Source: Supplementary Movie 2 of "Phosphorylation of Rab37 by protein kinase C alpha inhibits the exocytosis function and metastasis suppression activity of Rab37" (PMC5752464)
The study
Rab37 is a small GTPase previously linked to secretion of TIMP1, a metalloproteinase inhibitor. The authors ask whether the kinase PKCα affects Rab37 and its cargo transport, using cultured human lung cancer cells, mice and patient samples.

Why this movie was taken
It is one of three conditions (control, PKCα overexpression, PKCα knockdown). PC-14 lung cancer cells stably expressing FLAG-tagged wild-type Rab37 (not fluorescent) were transfected with GFP-TIMP1 (green, the only visible marker) and, in this movie, probably a PKCα expression vector. Live TIRF microscopy shows fluorescence close to the plasma membrane. Single panel; the printed clock runs from 00:00.003 to 02:58.003, read as minutes:seconds, about 3 min. Scale bar 20 µm.

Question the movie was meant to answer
How do GFP-TIMP1 vesicles near the plasma membrane behave over time in this condition, how many move, and in what way?

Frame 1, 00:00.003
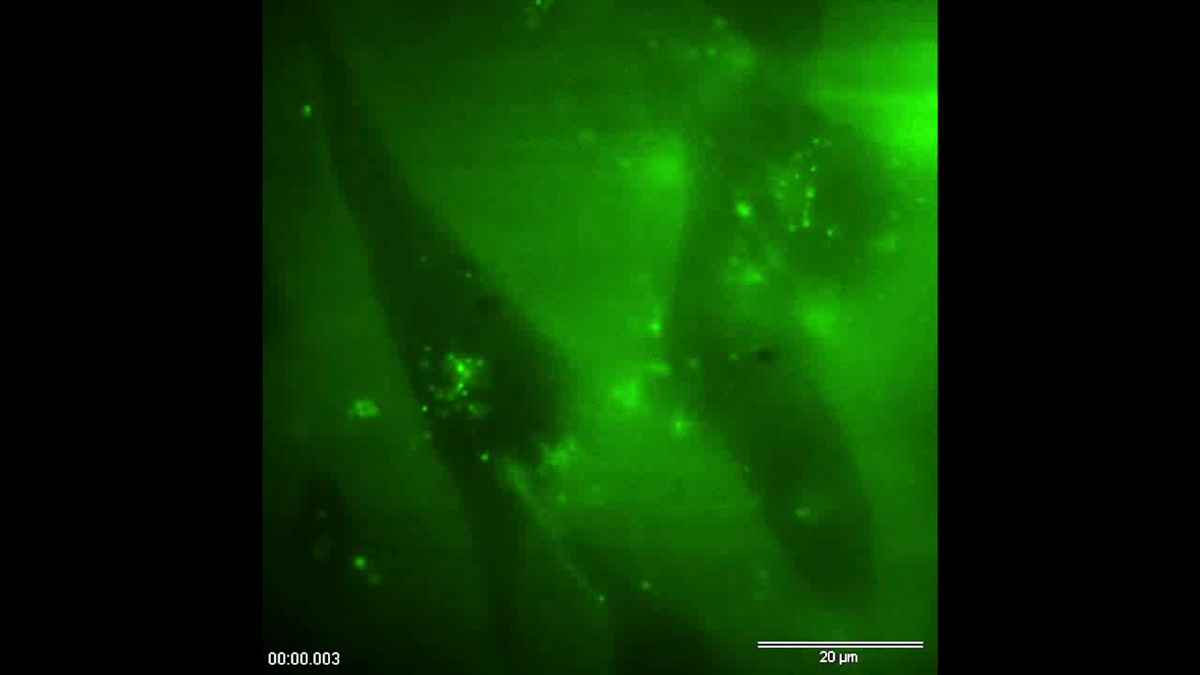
These lung cancer cells make GFP-TIMP1, a secreted inhibitor of matrix metalloproteinases, and the movie follows its passage to the cell surface. TIMP1 normally enters the ER, passes through the Golgi and leaves in carriers that travel along the cytoskeleton, then dock and fuse with the plasma membrane. Earlier work implicates the small GTPase Rab37, whose GTP-bound form would recruit the effectors for this transport. Rab37 is unlabelled here, so only its cargo can be seen. The experiment asks whether PKCα, probably overexpressed in this movie, changes how many carriers move and how they move.

At the start, a spindle-shaped cell holds its cargo unevenly: bright puncta crowd into a cluster about 8 µm across, with few elsewhere in the cell body. A neighbour carries a curved string of puncta, while another elongated cell has very few. The clusters may be carriers held near the Golgi or in a recycling or lysosomal compartment; without an organelle marker, I can't tell.

The cell bodies are darker than the space around them, which fits cargo enclosed in vesicles, with secreted GFP-TIMP1 or medium fluorescence outside. That haze also suggests illumination reaching beyond a thin membrane layer, so a visible punctum need not be docked. One frame cannot show motion or fusion.

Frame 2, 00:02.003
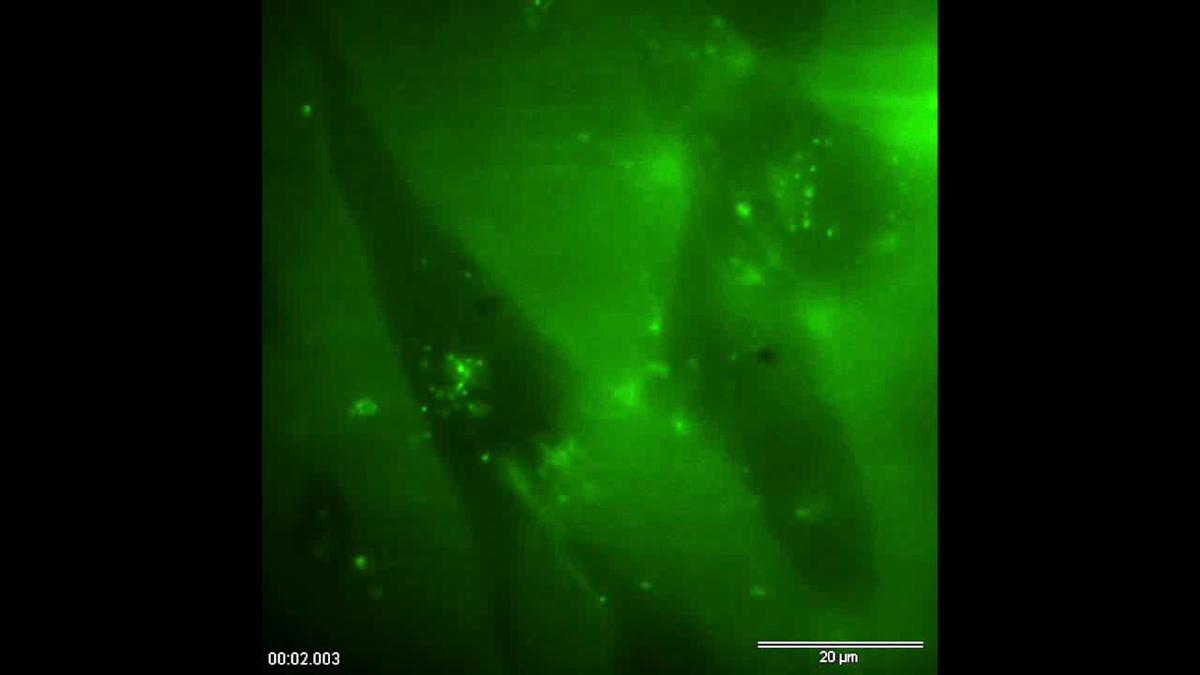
Most GFP-TIMP1 carriers stay in place over these two seconds. The cluster in the spindle-shaped cell and the curved string in its neighbour keep their arrangement almost punctum for punctum. In other cells, motors carry secretory vesicles at about 1 µm/s, so a carrier on a continuous run would have shifted by roughly 2 µm, which would show here. These puncta are therefore probably tethered, paused or part of a less mobile compartment, and their stillness alone cannot separate these options.

A few isolated puncta do change. One at the edge of the elongated cell dims, and another beyond that cell's far end becomes compact and brighter. Near the string-bearing cell's outer edge, one spot is lost and another appears about 6 µm away, too far to link confidently as one vesicle. Movement in depth could explain all three, and some may be particles outside the cells. No spreading cloud marks a fusion, although a brief one could fall between frames.

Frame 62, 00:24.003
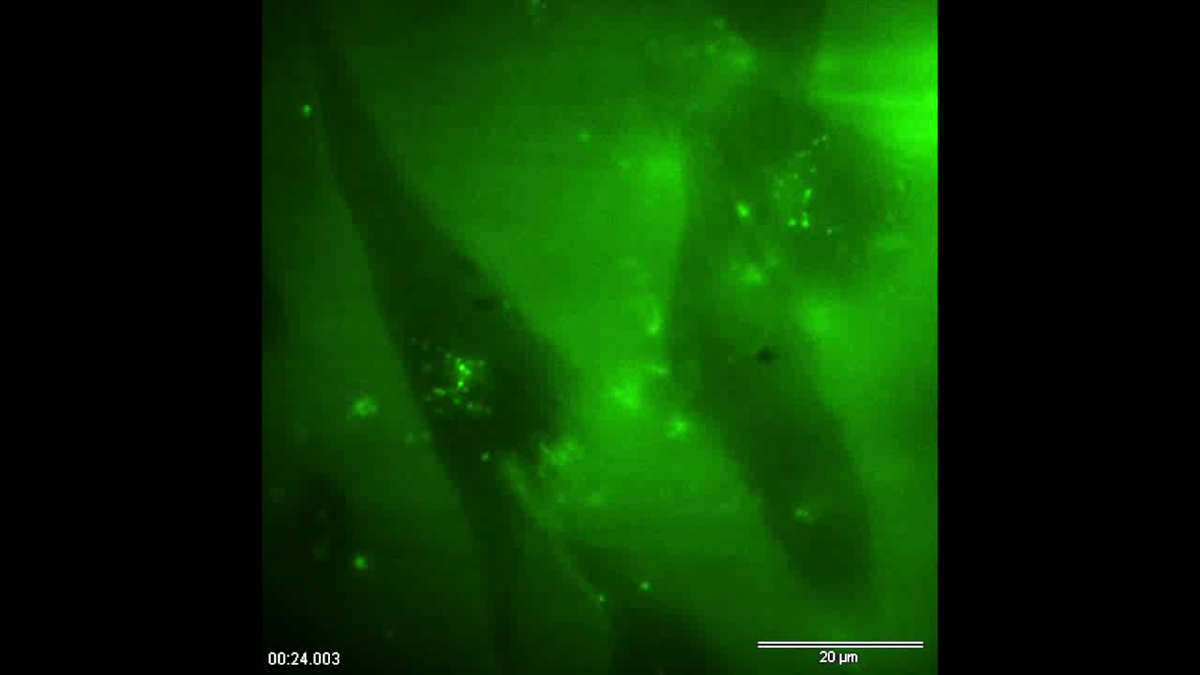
The string-bearing cell brings a GFP-TIMP1 carrier into view beside its lowest puncta. The carrier brightens in place from about 00:18 and stands well above its surroundings by 00:24, without a traceable approach from the side, so a rise toward the membrane or a focus change fits better than lateral transport. In the same cell the upper puncta form an oblique row about 5 µm long, pointing toward the cell margin. Carriers spaced along a microtubule would produce such a row, though a beaded tubule could too. Individual shifts are only a micron or two over 22 s, far slower than a sustained motor run, so short steps between pauses or slow drift of the compartment fit better. Fast runs between frames could still be missed.

In the spindle-shaped cell, the cluster's core persists while puncta around it change: one at the near cell edge disappears late, and a faint pair is now visible about 3–4 µm away. Its loss could be fusion or retreat in depth; I see no spreading release cloud.

The spot beyond the elongated cell's far end wanders by 2–3 µm, changes shape and vanishes between 00:18 and 00:20. It lies outside the visible cell body, so a loose particle is likelier than a carrier.

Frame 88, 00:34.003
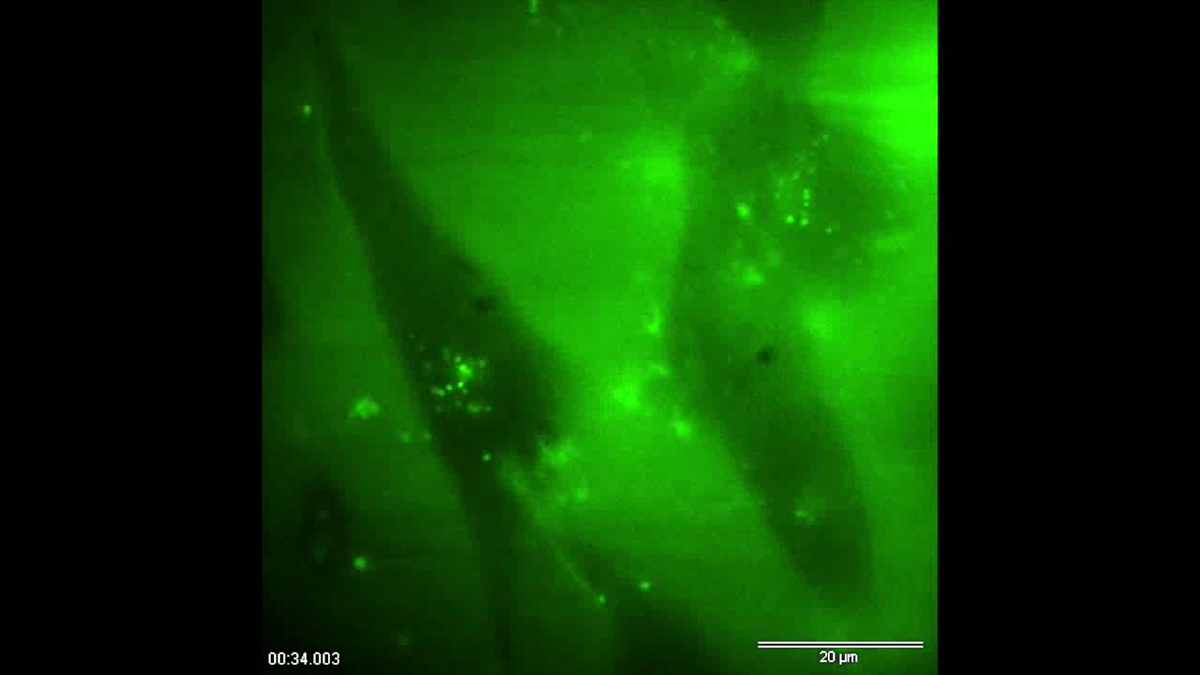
The string-bearing cell keeps redistributing its carriers by short steps, and none visibly makes a long run toward the cell margin. The carrier that came up beside its lowest puncta goes on brightening in place and is now among the brightest in the cell, so this GFP-TIMP1 is probably pausing near the membrane. Its elongated punctum and a fainter spot below it gradually give way to a nearly straight column of discrete puncta about 3.5 µm long, clearest from about 00:32. The individual shifts look like about a micron or less. Carriers spacing out along one microtubule would fit, as would a tubule beading or dividing; these puncta are too close together to follow singly. The oblique row above loosens and its outer end flickers, so that alignment is not a fixed structure.

The spindle-shaped cell retains its cluster core while the surrounding puncta make small rearrangements. The faint pair just beyond its near edge moves apart by roughly a micron, but may lie outside the cell.

The haze brightens at the end over cells and gaps alike, so it reports a change in illumination, not TIMP1 release. I see no convincing fusion event.

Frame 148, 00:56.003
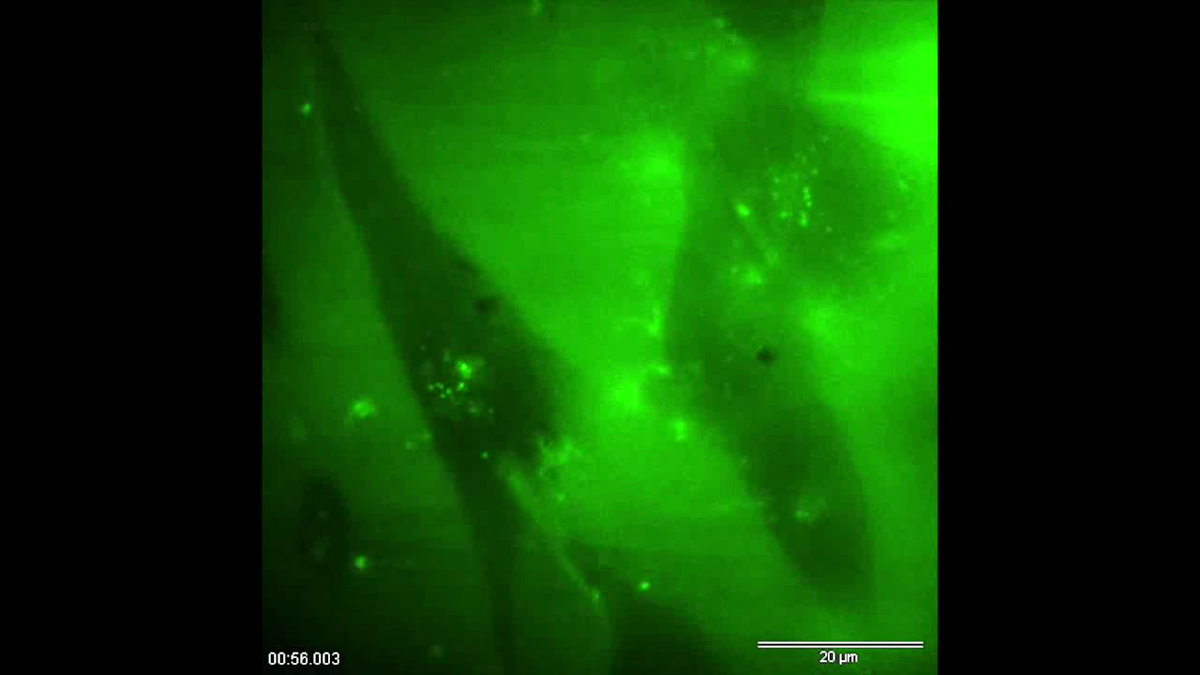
The string-bearing cell keeps its bright upper puncta and base in line, but the lower part of its GFP-TIMP1 column fades at about 00:46–00:52 and is back as a row of discrete puncta by 00:54, slightly curved. Loss and return in the same place fit carriers dipping in depth, or a tubule passing through focus, better than release. The bright carrier beside the base loses about half its brightness while drifting roughly 0.7 µm toward the cell interior. I see no long run outward. The oblique row's outer end disappears for several seconds and is faintly visible again by the end, so its earlier fading need not mean the carriers left.

The spindle-shaped cell retains its core, but several surrounding puncta dim or vanish although the haze brightens. Movement in depth, bleaching or fusion could cause this.

A thin line about 6 µm long is visible between two patches near the column, perhaps a tubule or a membrane fold. Beyond the elongated cell's end, a spot returns by 00:36 and is gone by 00:52, which favours an object moving in depth over fusion there.

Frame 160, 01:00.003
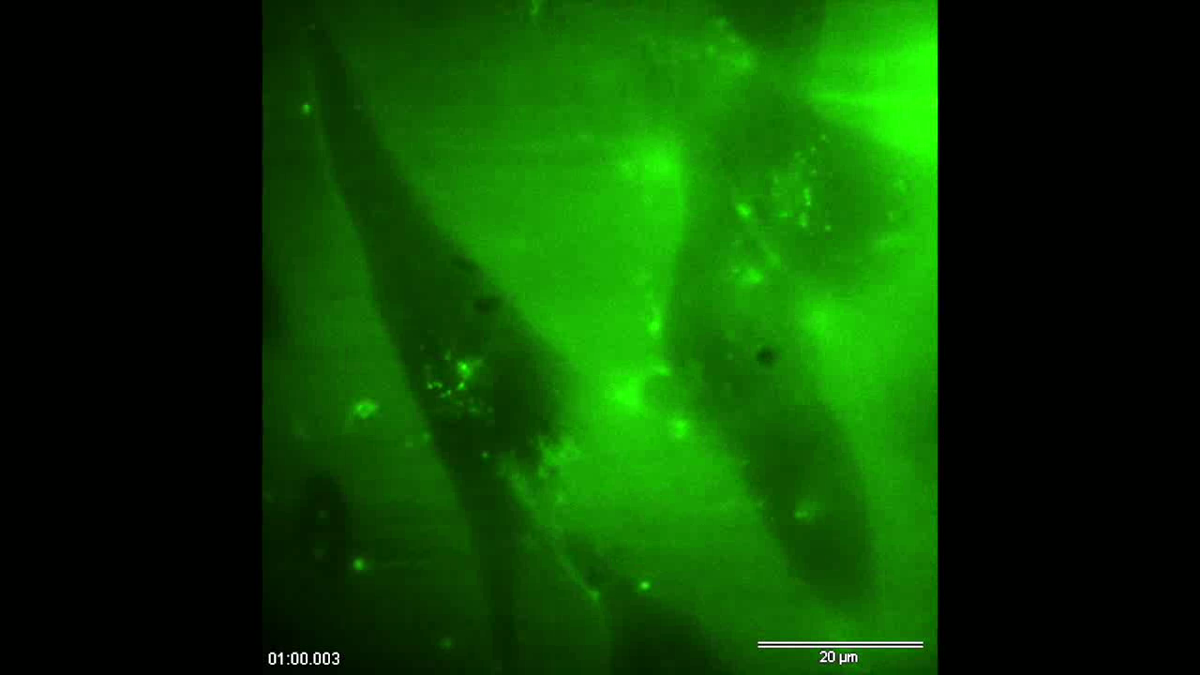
The carriers make almost no progress over these four seconds, so GFP-TIMP1 stays largely confined to its existing clusters. In the string-bearing cell, the column and the oblique row keep their order, with shifts well under a micron. A motor-driven carrier moving at the speed noted earlier would have covered about 4 µm. Tethering or pausing on a track therefore remains likely for most of them, and the spindle-shaped cell's cluster core also holds.

One isolated punctum beside the column's base becomes brighter and sharper without moving sideways. It shines where a bright punctum already stood at the start of the movie, so a carrier held in place and crossing the imaged layer fits better than a new arrival, though a slight focus change could do the same. The thin line near the column stays unchanged, leaving its identity as a tubule or fold open.

The elongated cell's margin facing the spindle-shaped cell carries a rounded bulge about 4 µm across, perhaps a small protrusion or bleb. It was there at the start with similar contrast, so it is not a new outgrowth. No punctum releases a spreading cloud, so I see no convincing fusion.

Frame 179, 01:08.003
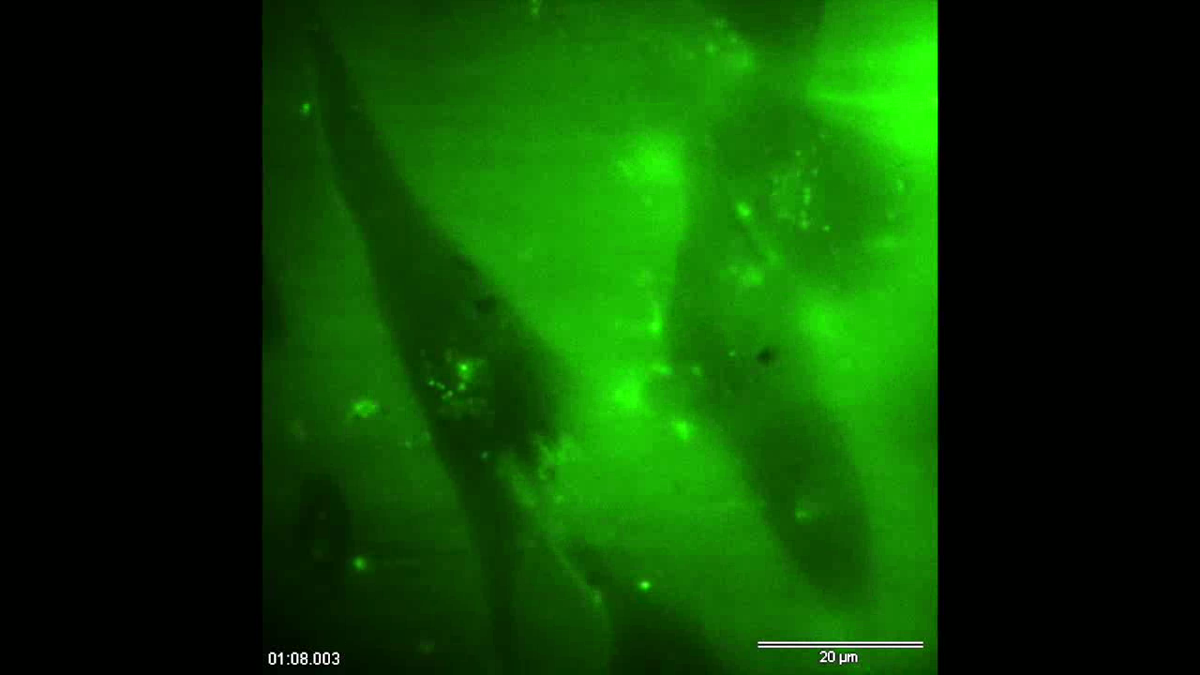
The elongated cell, which had few visible carriers, brings a GFP-TIMP1 punctum back into view. It comes up in place from about 01:02–01:04 and persists to 01:08 without shifting noticeably, within a fraction of a micron of where a punctum faded out some 40 s earlier. A carrier held at one site and moving in depth would look like this, though a focus change could do the same. A second punctum emerges near this cell's rounded bulge, where a faint one had also been seen at the start; at the margin I can't place it inside the cell.

The string-bearing cell keeps its column and the isolated punctum at its base almost fixed, while the outer end of the oblique row vanishes at about 01:02 and is back by 01:08. That quick return argues against release. The thin line keeps its position and contrast, which favours a lasting structure over a transient tubule.

In the spindle-shaped cell, the cluster core holds while puncta below it blur into a faint patch, probably through defocus. I see no long run or fusion cloud.

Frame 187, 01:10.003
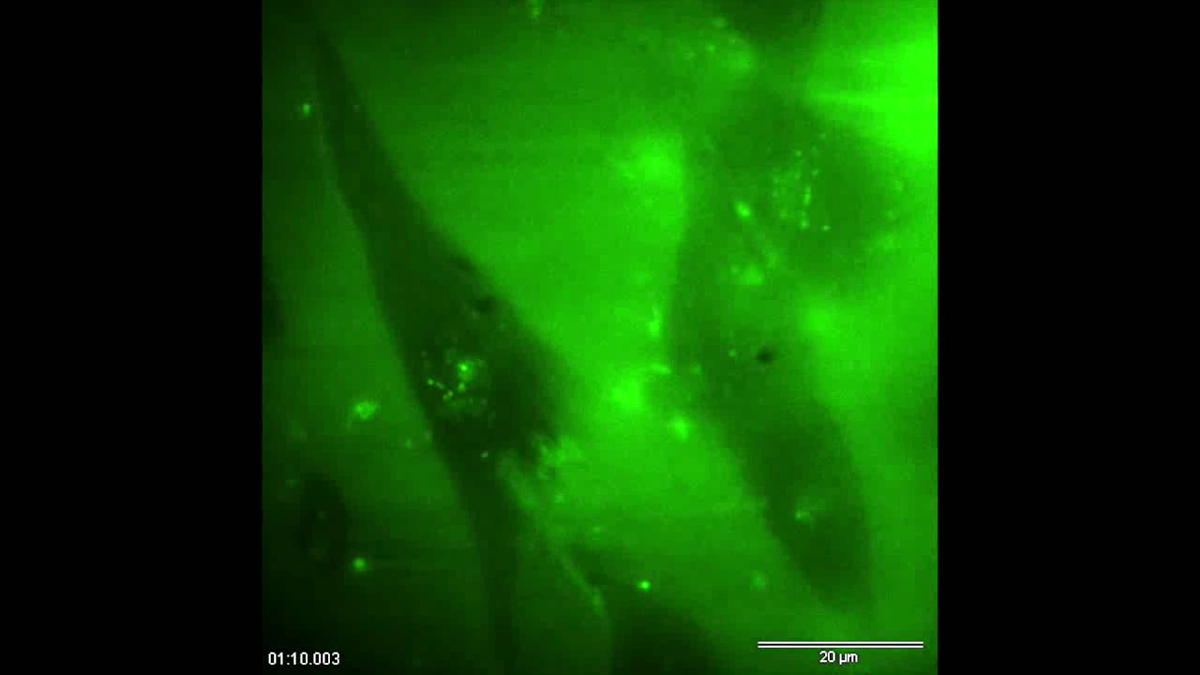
The carriers stay where they were over these two seconds, so nearly all of the GFP-TIMP1 remains in its existing clusters. In the spindle-shaped cell, the cluster core holds its arrangement. The patch that had blurred below it shows only faint specks, so I can't say whether those carriers went deeper or released their cargo.

In the string-bearing cell, the column, the punctum at its base and the returned outer end of the oblique row keep their positions. The elongated cell's inner punctum also persists in place at the same brightness, as a carrier tethered or paused at one depth would.

Outside the elongated cell, near its far end, a diffuse spot comes up in place. It could be the object that came and went there earlier, probably a particle drifting in depth. I see no long run or fusion cloud.

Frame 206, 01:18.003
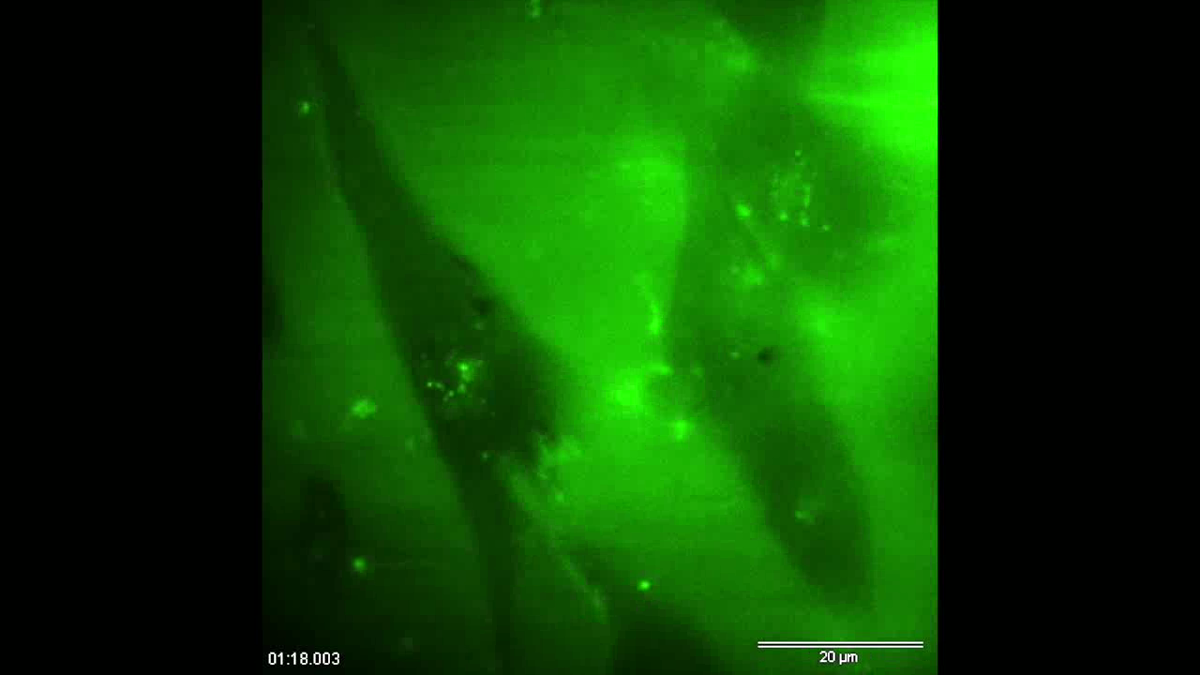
The spindle-shaped cell moves a GFP-TIMP1 carrier toward its cluster. A punctum that becomes distinct by 01:12, in the part of the cell leading to its long tapering end, shifts about 1.2 µm toward the core by 01:18, roughly 0.15 µm/s. This is slower than a sustained motor run but steadier than the jostling of its neighbours, so slow or frequently pausing transport along a track would fit. The cluster core itself holds.

In the string-bearing cell, the carrier that had brightened beside the column's base and then dimmed brightens again by 01:18. It now sits about 2.5 µm from the base on the side facing the cell interior, and it stayed faintly visible throughout, so it kept its cargo. Together with the faint inner row, it makes the cluster look like an incomplete loop about 4 µm wide. That geometry weakens my single-track idea: the puncta may instead surround a compartment, such as Golgi or a vacuole, but no marker tests this.

The elongated cell's inner punctum stays but weakens, while the one near its bulge fades. The spot beyond its far end disappears again, consistent with drift in depth. I see no spreading release cloud.

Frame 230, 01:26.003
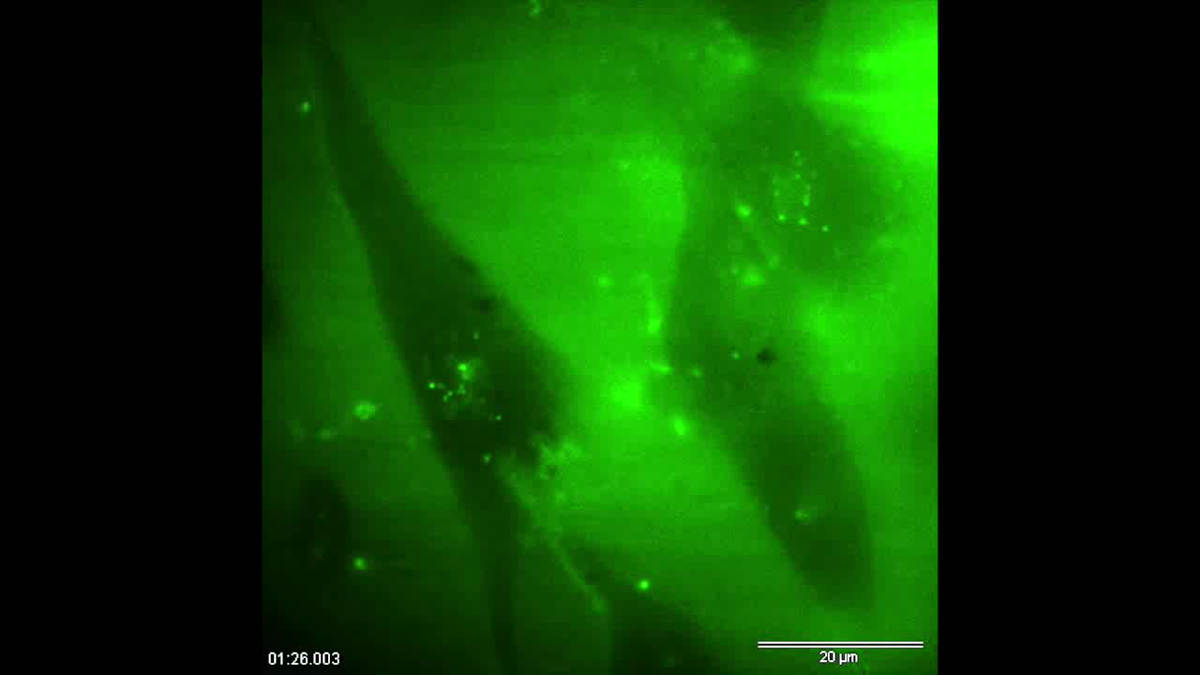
The spindle-shaped cell keeps carrying its moving GFP-TIMP1 punctum toward the cluster. The carrier brightens and advances another 1.2 µm or so in eight seconds, ending about 4 µm from the core. Its straight, steady approach favours transport along a track over drift, and it is directed toward the cluster, not outward. Another punctum comes up about 7–8 µm from the core on the far side and edges less than a micron away from it; arrival from depth explains that one as well as transport outward.

The string-bearing cell rearranges its carriers only slightly, but the loop becomes clearer. The lowest carriers now outline its base, while the column's bottom punctum separates visibly from those above it. The inner punctum persists. This strengthens the idea that carriers surround a compartment, although a bent tubule or several tracks would also fit. The elongated cell's inner punctum recovers its brightness in place, so its earlier weakening was not lasting cargo loss.

A spot in the space between these cells, visible by 01:22, drifts about 2 µm away from the elongated cell by 01:26. It lies outside the visible cell bodies and is probably a free particle. I see no fusion cloud.

